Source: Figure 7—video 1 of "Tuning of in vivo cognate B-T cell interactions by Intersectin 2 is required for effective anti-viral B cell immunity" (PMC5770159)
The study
The authors use mice lacking Intersectin 2 (ITSN2), an adaptor protein that activates Cdc42 and binds the actin regulators WASp and WIP, to ask what it does in B cells and immune responses.

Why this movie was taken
It compares B cells of the two genotypes side by side in the same tissue without immunisation. Purified wild-type (WT) and Itsn2-/- (knockout, KO) mouse B cells were labelled with different dyes and transferred together into WT recipient mice. After 24 h a popliteal lymph node was explanted and part of it imaged by multiphoton microscopy. Single panel: WT B cells are white/gray, ITSN2 KO B cells green, as labelled in the frames. The colours are whole-cell dyes (CTV and CFSE), marking which cell is which, not activity; the legend gives CTV for WT and CFSE for KO, the main text the reverse. Recipient tissue is not labelled. The printed clock runs from 00:00 to 33:20 (apparently min:s), about 61 distinct frames, so roughly 33 s apart. Scale bar 50 µm.

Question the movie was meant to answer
Where are the transferred WT and KO B cells in the unimmunised lymph node, and how does each move over time?

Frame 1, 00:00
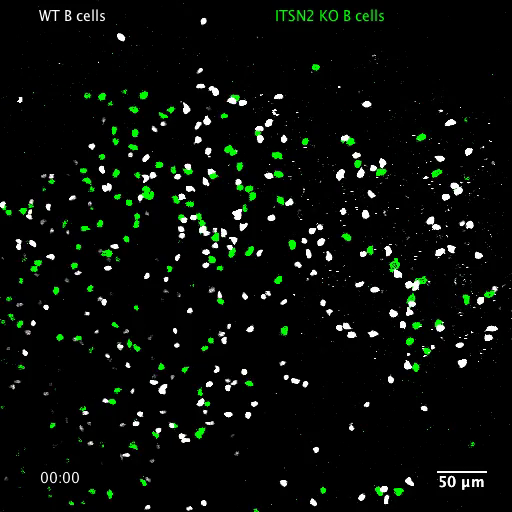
Naive B cells from two genotypes share one explanted popliteal lymph node, so both populations experience the same stroma and chemokines, and differences between them should mainly reflect the B cells themselves. From other work, transferred B cells enter through high endothelial venules, and CXCR5 draws them toward CXCL13-rich follicles. There they crawl continuously over the stromal network in a largely random walk at several micrometres per minute, searching for antigen. This amoeboid crawling depends on actin remodelling at the leading edge and contraction at the rear. ITSN2 activates Cdc42 and binds WASp and WIP, so its loss could plausibly impair polarity, speed or positioning; the movie tests whether it does so without immunisation.

At 24 h, both WT and ITSN2 KO cells have reached the node, so ITSN2 is not strictly required for entry. They intermingle in loose groups separated by sparser tissue, probably follicles or parts of them, although no boundary is labelled. KO cells are common in the boxed region, while WT cells predominate in the group across the field; without the input ratio, this cannot measure homing. Both genotypes include rounded and elongated cells, the latter consistent with crawling, but one frame cannot show speed or direction.

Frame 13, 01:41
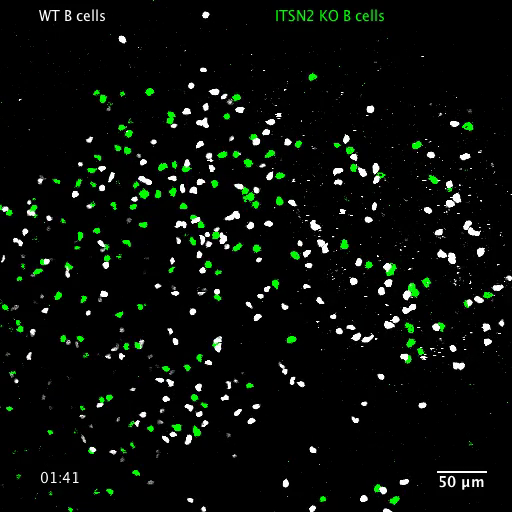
B cells of both genotypes crawl independently through the same tissue. Near the border between the groups, an isolated KO cell advances about 12 µm in under two minutes while a WT cell below the larger group covers about 14 µm, roughly 7-8 µm/min net. Other cells of each type, including several WT cells in the sparse tissue, shift only a few micrometres. Neighbours head in different directions, so this is not tissue drift, and it supports the earlier reading that elongated shapes reflect crawling. Several WT cells also round up or stretch within a frame or two, as expected when leading-edge actin pushes and the rear retracts.

Averaged over the cells that can be followed through this interval, in-plane speed is about 4.6 µm/min in WT (166 cells) and 4.7 µm/min in KO (101 cells), so no slowing of KO cells is detectable. In the same kind of explant, naive WT B cells have been reported at 5.2 µm/min [PMC6077251]. KO cells therefore still assemble a working motile machinery; other Cdc42 activators such as DOCK8 may compensate, though that is a guess. Four KO cells draw together into a loose cluster, which could be chance crowding. Both groups keep their outlines, so most movement is local searching.

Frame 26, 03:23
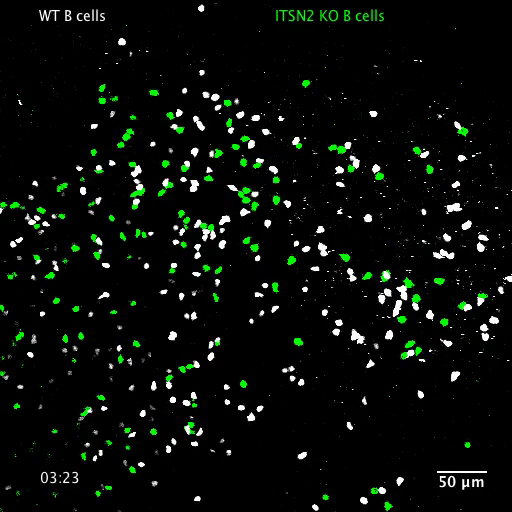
B cells of both genotypes keep searching locally, moving at very different speeds within each population. One WT cell below the WT-rich group travels about 17 µm in 1.7 min, while a small WT file in the gap between groups hardly advances. Among KO cells, one at the outer margin covers about 9 µm and the isolated one in the gap about 7 µm. Varied crawling is typical of naive B cells, which probably alternate between runs and pauses or turns; these few cells cannot rank the genotypes.

KO cells also change shape: two neighbours in the KO-rich area go from rounded to stretched with little net travel, so front-rear deformation does not require ITSN2. A KO cell that was barely detectable in the sparse tissue becomes bright, probably by crawling into the imaged depth, so in-plane tracks miss some motion. The four-cell KO cluster persists but loosens slightly, still compatible with transient crowding. Both groups otherwise hold their positions.

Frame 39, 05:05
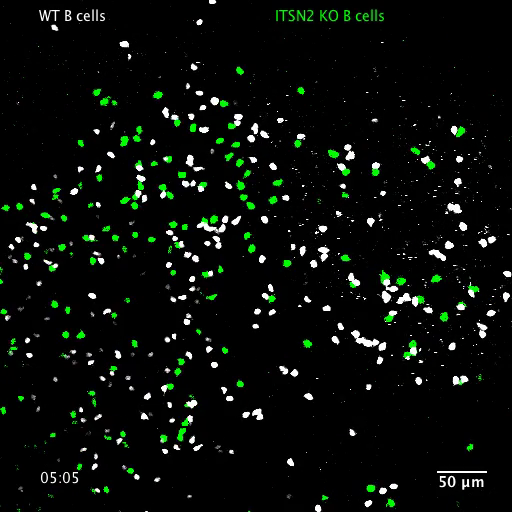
B cells of both genotypes keep making and breaking brief contacts as they search. Two adjacent KO cells in the left-hand group stay close for about a minute, then part, their separation growing from roughly 6 to 16 µm as one moves about 8 µm in the last half-minute. This uneven pace supports the earlier guess that crawling alternates between pauses and runs, now seen in a KO cell. The four-cell KO cluster opens into a looser string, strengthening the chance-crowding reading over stable adhesion. Below the WT-rich group, several WT cells form a short file; they may share a stromal strand, but the stroma is unlabelled.

The isolated KO cell in the gap advances about 9 µm, while a WT cell in the sparse tissue covers about 13 µm, both within the range already seen for naive B cells. Another KO cell brightens almost in place at the upper edge, probably entering from another depth. Both groups keep their overall positions.

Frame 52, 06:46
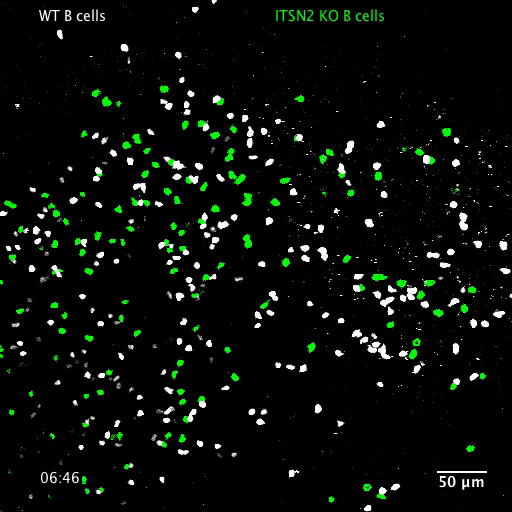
B cells of both genotypes continue their independent, stop-and-go search, and contacts form and dissolve in each population. Along the inner edge of the KO-rich group, two pairs of KO cells close from about 14 µm apart to touching. The WT cells packed at that group's lower edge spread apart, while the WT file seen earlier becomes an irregular cluster. This gives no sign that the file was a lasting structure, and a shared strand remains a guess.

In the sparse tissue, two WT cells each advance about 15 µm on converging paths, narrowing their gap from roughly 57 to 27 µm; chance crossing explains this as well as attraction. The isolated KO cell makes only about 5 µm and another near the lower margin hardly moves, yet a KO cell in the gap travels about 10 µm and stretches. Slow KO cells therefore may just be pausing.

A KO cell at the upper edge shrinks and vanishes almost in place, probably leaving the imaged depth. Most of the distribution holds, but along the KO-rich group's upper margin 12 of the 16 tracked cells with clear movement across that margin head outward, mainly WT cells.

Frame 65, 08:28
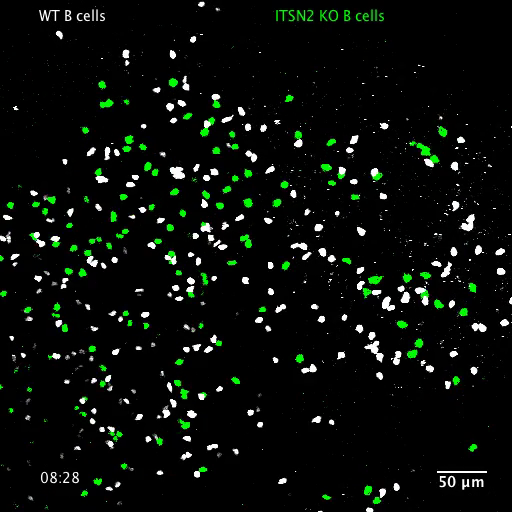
B cells of both genotypes switch between slow and fast crawling, and the gap now shows this within individual KO cells. The isolated KO cell that made only about 5 µm last interval now advances steadily for about 16 µm (roughly 9 µm/min), while what appears to be the earlier stretched KO cell rounds up and gains only about 6 µm. This strengthens the reading of slow KO cells as pausing; ITSN2 is not needed to resume a run. Slowness can last, though: the KO cell near the lower margin and a WT cell at the upper edge barely move.

The two converging WT cells narrow their gap from about 27 to 15 µm, mostly early, without touching, so attraction remains unproven. One KO pair stays in contact throughout, while several KO cells beyond the gap form a short file, so such files are not WT-specific. A KO cell beside the WT-rich group fades in place, probably leaving the imaged depth. Both groups keep their places, but the sparse fringe above the left-hand group rises from about six to nine cells and now includes KO cells, as most moving cells along that margin head outward.

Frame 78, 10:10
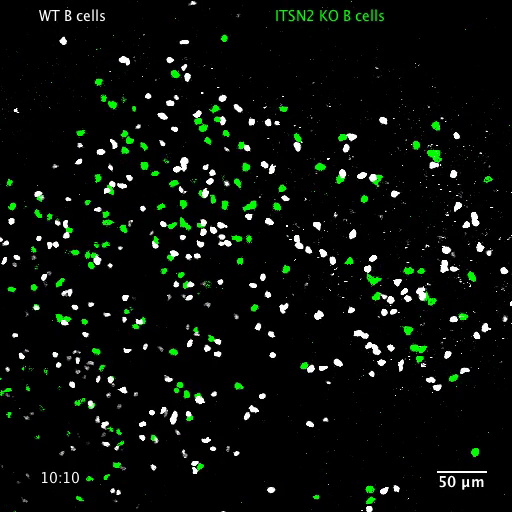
B cells of both genotypes keep up their stop-and-go search, and several close associations loosen. The two WT cells in the sparse tissue stop converging: they travel about 7-8 µm in roughly the same direction, staying about 15 µm apart. This weakens the case for attraction. In the left-hand group, a compact WT clump persists for about a minute and then opens into distinct cells, while two touching KO cells part to about 13 µm. Beyond the gap, the KO string closes up while one member stands apart.

A KO cell in the gap makes most of a roughly 9 µm advance within half a minute, then holds still, another instance of run and pause without ITSN2. A second KO cell stretches almost in place. One KO cell fades within the left-hand group and two appear, one in the sparse tissue above that group and one at the outer side of the WT-rich group, probably by crossing imaging depths. Both genotypes remain intermingled, with no sign of genotype-specific repositioning.

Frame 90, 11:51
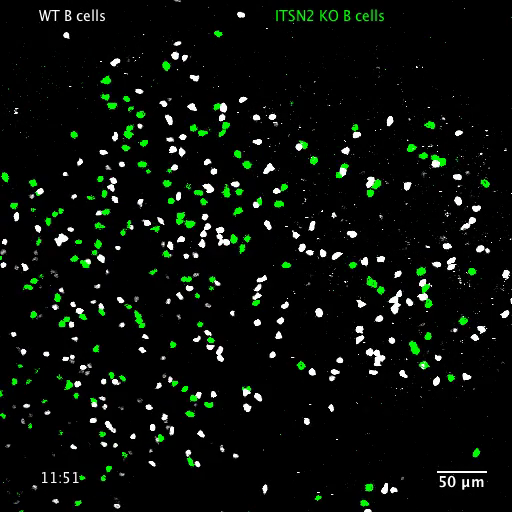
B cells of both genotypes go on searching independently, and crowding around a cell turns over within a minute or so. In the left-hand group, several KO cells and a WT neighbour bunch up within the first half-minute, then spread apart again, too briefly to suggest stable adhesion. Across the field, a compact KO clump opens into a short row. Meanwhile, three WT cells and one KO cell line up in the gap; such mixed files suggest that both genotypes may follow the same unlabelled stromal paths, or align by chance.

At the upper side of the WT-rich group, a KO cell travels about 17 µm, roughly 10 µm/min, while an adjacent WT cell appears to gain only about 5 µm. Below that group, one WT cell covers about 13 µm and its neighbour about 4 µm, so variation within a genotype remains large. The KO cell near the lower margin still barely moves. Another KO cell shrinks and fades as it advances near the upper edge, probably leaving the imaged depth. Both groups keep their places, but along the left-hand group's upper margin most moving cells head outward, chiefly WT cells.

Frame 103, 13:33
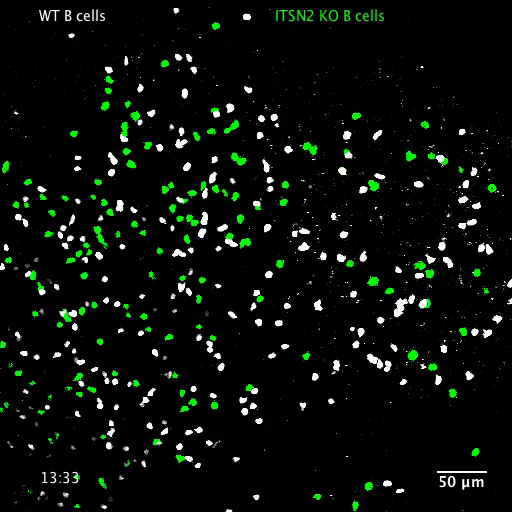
B cells of both genotypes keep searching, with comparable runs and pauses. At the top of the gap, a WT cell runs steadily for about 19 µm (11 µm/min) while a neighbouring KO cell first holds nearly still, then advances about 11 µm, again showing a restart without ITSN2. Below the WT-rich group, a KO cell and a WT cell each cover about 15-16 µm, whereas another WT cell nearby makes only about 7 µm. Such speed is therefore possible without ITSN2, and the averages agree too: over all cells followed through this interval, in-plane speed is about 5.1 µm/min in WT and 5.0 µm/min in KO.

Contacts remain short-lived. The mixed WT-KO file in the gap loses its alignment as its cells move apart, weakening the shared-strand idea. In the left-hand group, a tight WT clump opens into single cells; near its inner border, two KO pairs close from about 14-19 µm to touching. The KO cell near the lower margin still hardly moves, a pause or arrest now lasting minutes. Both populations stay intermingled.

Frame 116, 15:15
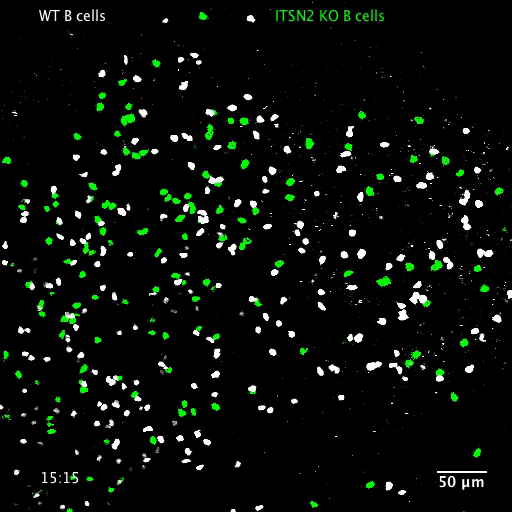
B cells of both genotypes keep searching, and contacts among KO cells form, last or break without ITSN2. In the left-hand group, a touching KO pair parts steadily to about 22 µm; nearby, three KO cells gather into a touching chain as two crawl about 8-10 µm and the third barely moves. Within the WT-rich group, two KO cells close from about 19 µm to contact in half a minute, then stay together for about another minute. These mixed outcomes still fit chance encounters between independently moving cells. Another large KO profile resolves into two cells, probably neighbours overlapping in depth; naive B cells seldom divide.

In the sparse tissue above the left-hand group, a KO cell travels about 16 µm and a WT cell about 15 µm on diverging headings, while a second WT cell makes only about 5 µm. A KO cell near the lower margin remains almost stationary. Overall positioning is unchanged.

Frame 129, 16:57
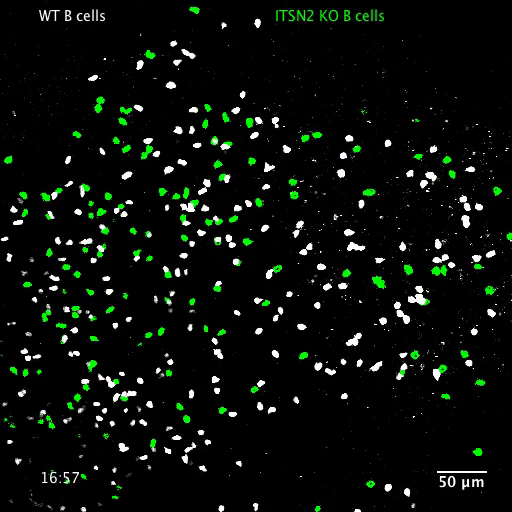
B cells of both genotypes keep searching locally, while brief associations continue to turn over. In the left-hand group, two touching KO cells part steadily to about 16 µm. Of the three chained KO cells seen last time, one stays almost still as the other two move off together, still touching. Loss of some contacts but not others again fits independent crawling better than firm adhesion. Another large KO profile, at the top of the gap, resolves into two cells about 12 µm apart, more likely overlapping neighbours than a division.

Movement through depth involves both genotypes: a WT cell in the left-hand group brightens in place within about a minute, while two KO cells above the WT-rich group shrink almost in place.

Near the lower margin, two KO cells and an adjacent WT cell barely move. Slowness there is therefore not KO-specific and may reflect local surroundings, though that is a guess. Overall positioning is unchanged.

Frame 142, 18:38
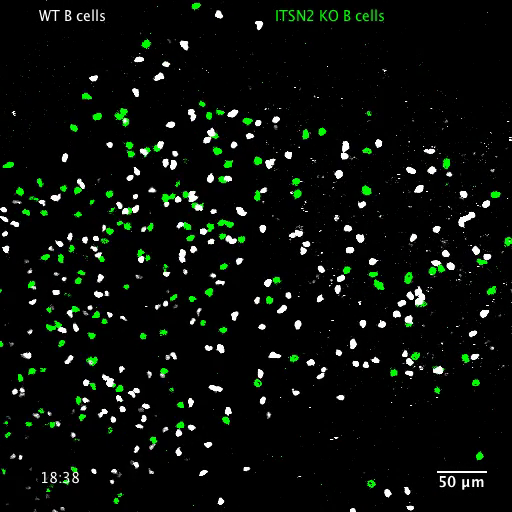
B cells of both genotypes keep searching locally, and the left-hand group now shows how large KO profiles arise. Two KO cells about 13 µm apart crawl together, appear as one large body, then separate into two distinct cells half a minute later, still touching. Another large KO profile, in the WT-rich group, also resolves into two. This strengthens the earlier reading of overlapping neighbours over division.

KO contacts remain mixed: at the upper side of the left-hand group, one touching pair parts to about 23 µm, mostly in the first half-minute, while an adjacent KO cluster stays together. Across the field, a compact WT clump persists with a KO cell at its edge, so longer associations are not genotype-specific.

In the sparse tissue above the left-hand group, a KO and a WT cell each cover about 11-12 µm, whereas another WT cell there hardly moves. The slow cells of both genotypes near the lower margin remain slow, still compatible with a local influence. Both groups keep their places, but along the left-hand group's upper margin 14 of 16 clearly moving cells head outward, WT and KO alike. The slow cells show no such shift, so this looks like crawling rather than tissue drift.

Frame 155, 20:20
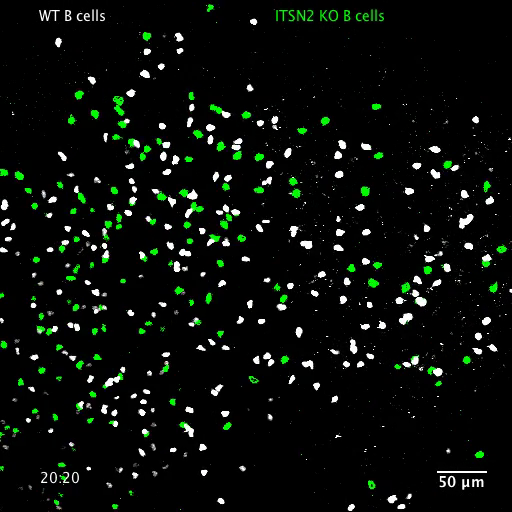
B cells of both genotypes keep searching locally, and associations that lasted through the previous interval now have different fates. At the upper side of the left-hand group, the KO cluster that had stayed together stretches into a string, its ends moving from about 9 to 24 µm apart as its leading cells crawl outward. In the middle of that group, two KO cells overlap, part to about 11 µm and touch again within 1.7 min. Across the field, the compact WT clump loosens, yet two touching WT cells farther out stay joined almost in place. Neither release nor prolonged contact is genotype-specific.

At the upper edge, a KO cell runs steadily for about 14 µm (8 µm/min), while three KO cells in and beyond the gap, and a nearby WT cell, barely move. A KO cell brightens as it advances about 10 µm, and a WT cell appears nearly in place, both probably entering the imaged depth. Both groups keep their places, though KO cells along the left-hand group's upper margin shift outward by about 4 µm on average while WT cells there show no net shift.

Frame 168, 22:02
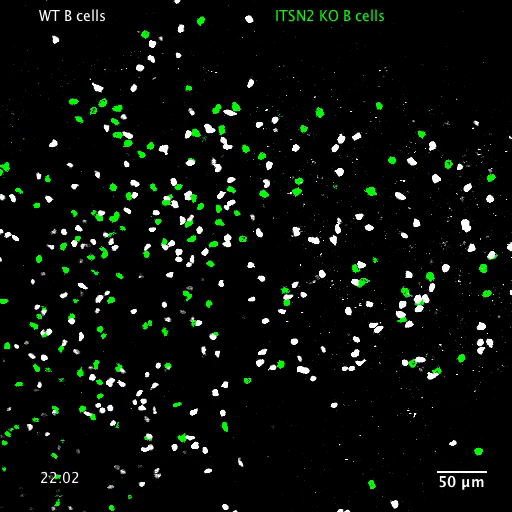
B cells of both genotypes keep searching locally, and a mixed crowd that had loosened now re-forms. In the WT-rich group, several WT cells pack together again with KO cells at the edge, while farther out three WT cells draw into contact. Such recurrence could reflect a locally favoured path or chance crowding in dense tissue; the unlabelled stroma leaves both open.

KO cells still travel well. At the upper side of the left-hand group, the KO string opens further as its end cell crawls about 16 µm toward another KO cell, narrowing their gap from roughly 27 to 12 µm. Above the WT-rich group, a KO cell covers about 15 µm, more than half of it in the first half-minute, then slows: another run-to-pause switch without ITSN2.

Near the lower margin, one KO cell remains almost fixed and another gains only about 3 µm, while a nearby WT cell moves about 9 µm, weakening the idea of a uniformly slow local environment. One KO cell appears almost in place and another fades, probably crossing the imaged depth. Overall positioning is unchanged.

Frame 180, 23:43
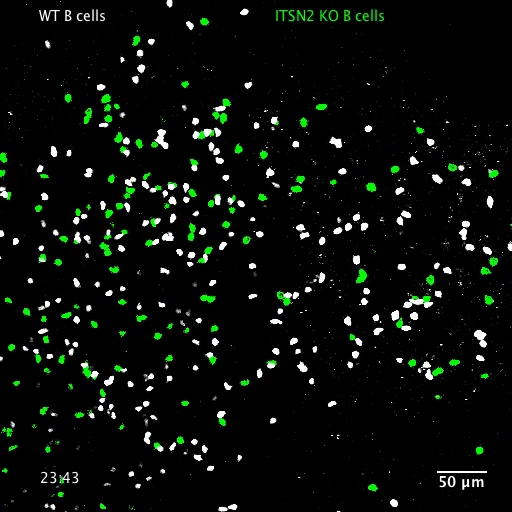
B cells of both genotypes keep searching locally, and large KO profiles now form at separate sites. At the upper side of the left-hand group, two KO cells about 17 µm apart converge into one elongated profile; in the WT-rich group, two others do the same. This adds support for large profiles being overlapping neighbours. Lower in the left-hand group, one KO cell crawls about 17 µm (10 µm/min) toward a slower KO cell, steadily closing a 24 µm gap to contact. Nearby WT cells also approach each other, one pair from about 27 to 15 µm, so chance encounters still suffice.

The mixed crowd in the WT-rich group, re-formed last interval, opens into a looser row, so it too was transient. At the upper edge a KO cell covers about 11 µm while another gains only about 3 µm.

A KO cell above the WT-rich group and a WT cell near the lower margin vanish almost in place, and a WT cell appears in the gap, probably crossing the imaged depth. Overall positioning is unchanged.

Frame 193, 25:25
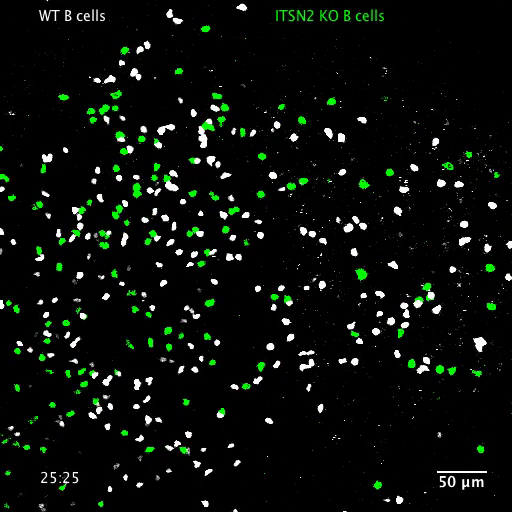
B cells of both genotypes keep searching locally, and most large KO profiles formed earlier come apart. In the left-hand group, an elongated KO profile resolves into two cells that steadily part to about 14 µm; another on its upper side also appears to separate. This again fits neighbours overlapping, not division. The large KO profile in the WT-rich group instead stays compact. Three WT cells at the outer margin draw into one dense clump, so close packing is not KO-specific.

Near the left-hand group's inner border, two WT cells close from about 35 to 9 µm, while a touching KO pair above them stays together. At the upper edge, a KO cell covers about 15 µm (9 µm/min), yet KO cells near the lower margin gain only about 2-5 µm.

A faint KO cell in the gap brightens as it advances about 16 µm; another above the WT-rich group vanishes almost in place, both probably crossing the imaged depth. Both groups keep their places, but along the left-hand group's upper margin 15 of 19 clearly moving cells head outward, both genotypes included.

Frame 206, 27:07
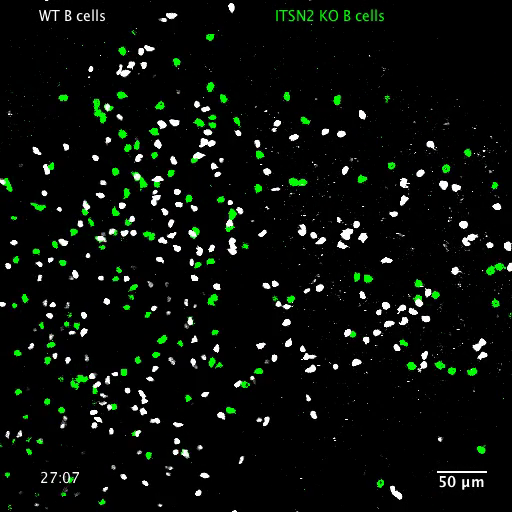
B cells of both genotypes keep searching locally, and the large KO profile that had stayed compact in the WT-rich group now comes apart. It lengthens, then resolves into two KO cells about 11 µm apart; near the outer margin, another KO profile becomes a touching pair. Both again favour neighbours overlapping in depth over division. The dense WT clump at that margin also opens into separate cells, so its packing was transient.

At the upper side of the left-hand group, KO cells bunch into a chain within the first half-minute and stay together, while a WT pair at the inner border meets and remains in contact. ITSN2 status therefore does not separate brief from longer associations.

Above the gap, a KO cell advances steadily for about 11 µm, yet two KO cells near the lower margin, like a WT cell there, gain only about 1-4 µm. A faint KO cell in the left-hand group brightens progressively almost in place, probably entering the imaged depth. The outward bias along the left-hand group's upper margin continues in both genotypes, with 14 of 19 clearly moving cells heading outward.

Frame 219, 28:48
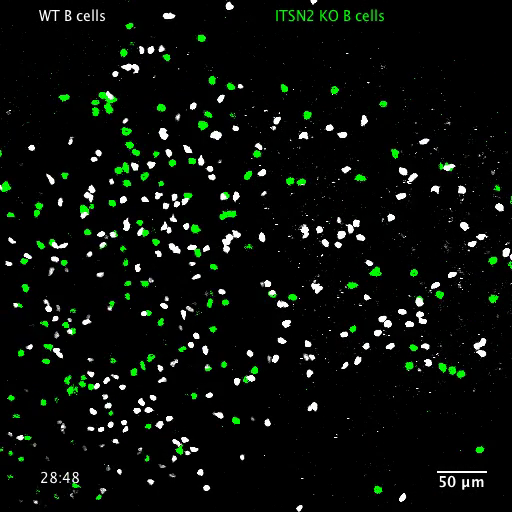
B cells of both genotypes keep searching locally, and the KO cells that had just separated move further apart. In the WT-rich group, the two KO cells that emerged from one large profile part from about 11 to 26 µm, mostly late; the touching KO pair at the outer margin also separates. This fits independent crawlers that had briefly overlapped.

Other associations grow. At the upper side of the left-hand group, a KO cell holds still for half a minute, then crawls about 11 µm into the KO chain, which rearranges into a compact cluster touching a WT cell. Below the WT-rich group, one KO cell steadily closes on two slower ones, narrowing its gap from about 20 to 9 µm. Near the left-hand group's inner border, KO cells draw into one elongated profile, while WT cells above form similarly large profiles, so apparent merging is not KO-specific.

A faint KO cell at the upper edge brightens, probably entering the imaged depth. KO cells near the lower margin stay slow (about 2-6 µm). Along the left-hand group's upper margin, 13 of 16 clearly moving cells again head outward, most of them WT.

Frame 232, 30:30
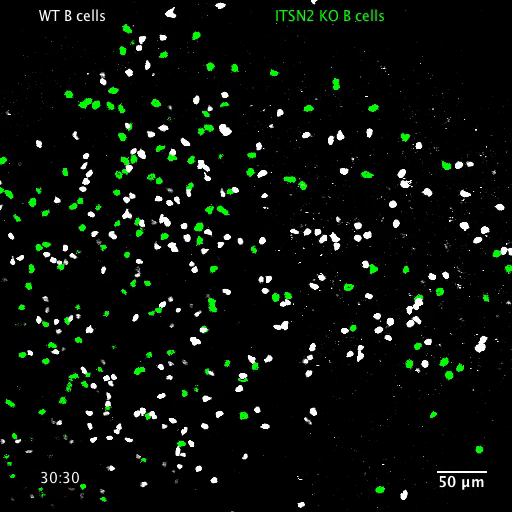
B cells of both genotypes keep searching locally, and the compact KO cluster formed last interval comes apart. At the upper side of the left-hand group, its cells split into smaller clumps within the first half-minute, then spread into a row about 35 µm long as the attached WT cell moves off. Near the inner border, the elongated KO profile resolves into two cells about 13 µm apart, and a WT clump below it opens into a row. Release again occurs in both genotypes.

New associations replace these. Two WT pairs with a gap between them converge into a file of five cells, while two KO cells form another large profile.

Three KO cells run steadily for about 19 µm each (11 µm/min): two head outward above the gap and its inner border, and the third moves along the upper side of the WT-rich group. They match the fastest WT run reported earlier, and across all followed cells the averages are also alike, about 4.8 µm/min in WT and 5.0 µm/min in KO. Near the lower margin, two KO cells and a WT cell gain at most about 3 µm. Below the WT-rich group, a KO cell appears, probably from another depth. Cells of both genotypes along the left-hand group's upper margin shift outward by about 4 µm on average, so that sparse fringe is gaining cells while the rest of the distribution holds.

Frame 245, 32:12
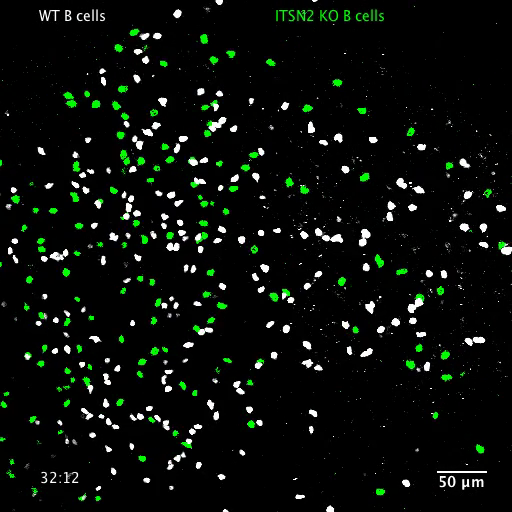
B cells of both genotypes keep searching locally, and files and clumps continue to turn over. In the left-hand group, the file of five WT cells loses its alignment within about a minute and spreads into a loose scatter, so the alignment was transient. Two KO cells about 8 µm apart appear as one profile for roughly a minute, then as two again. Near the inner border, another large KO profile resolves into cells about 20 µm apart, while one at the upper side parts steadily to about 18 µm, one member drawing up to another KO cell. All three favour temporary overlap. Lower down, however, several WT cells stay bunched as a KO cell beside them moves off.

At the upper edge a KO cell advances about 14 µm. Near the lower margin, the WT cell that was slow now covers about 12 µm, while its KO neighbours gain at most 2-3 µm, further weakening the idea of a shared local brake.

A faint KO cell appears almost in place at the outer margin, probably from another depth. Overall positioning is unchanged.

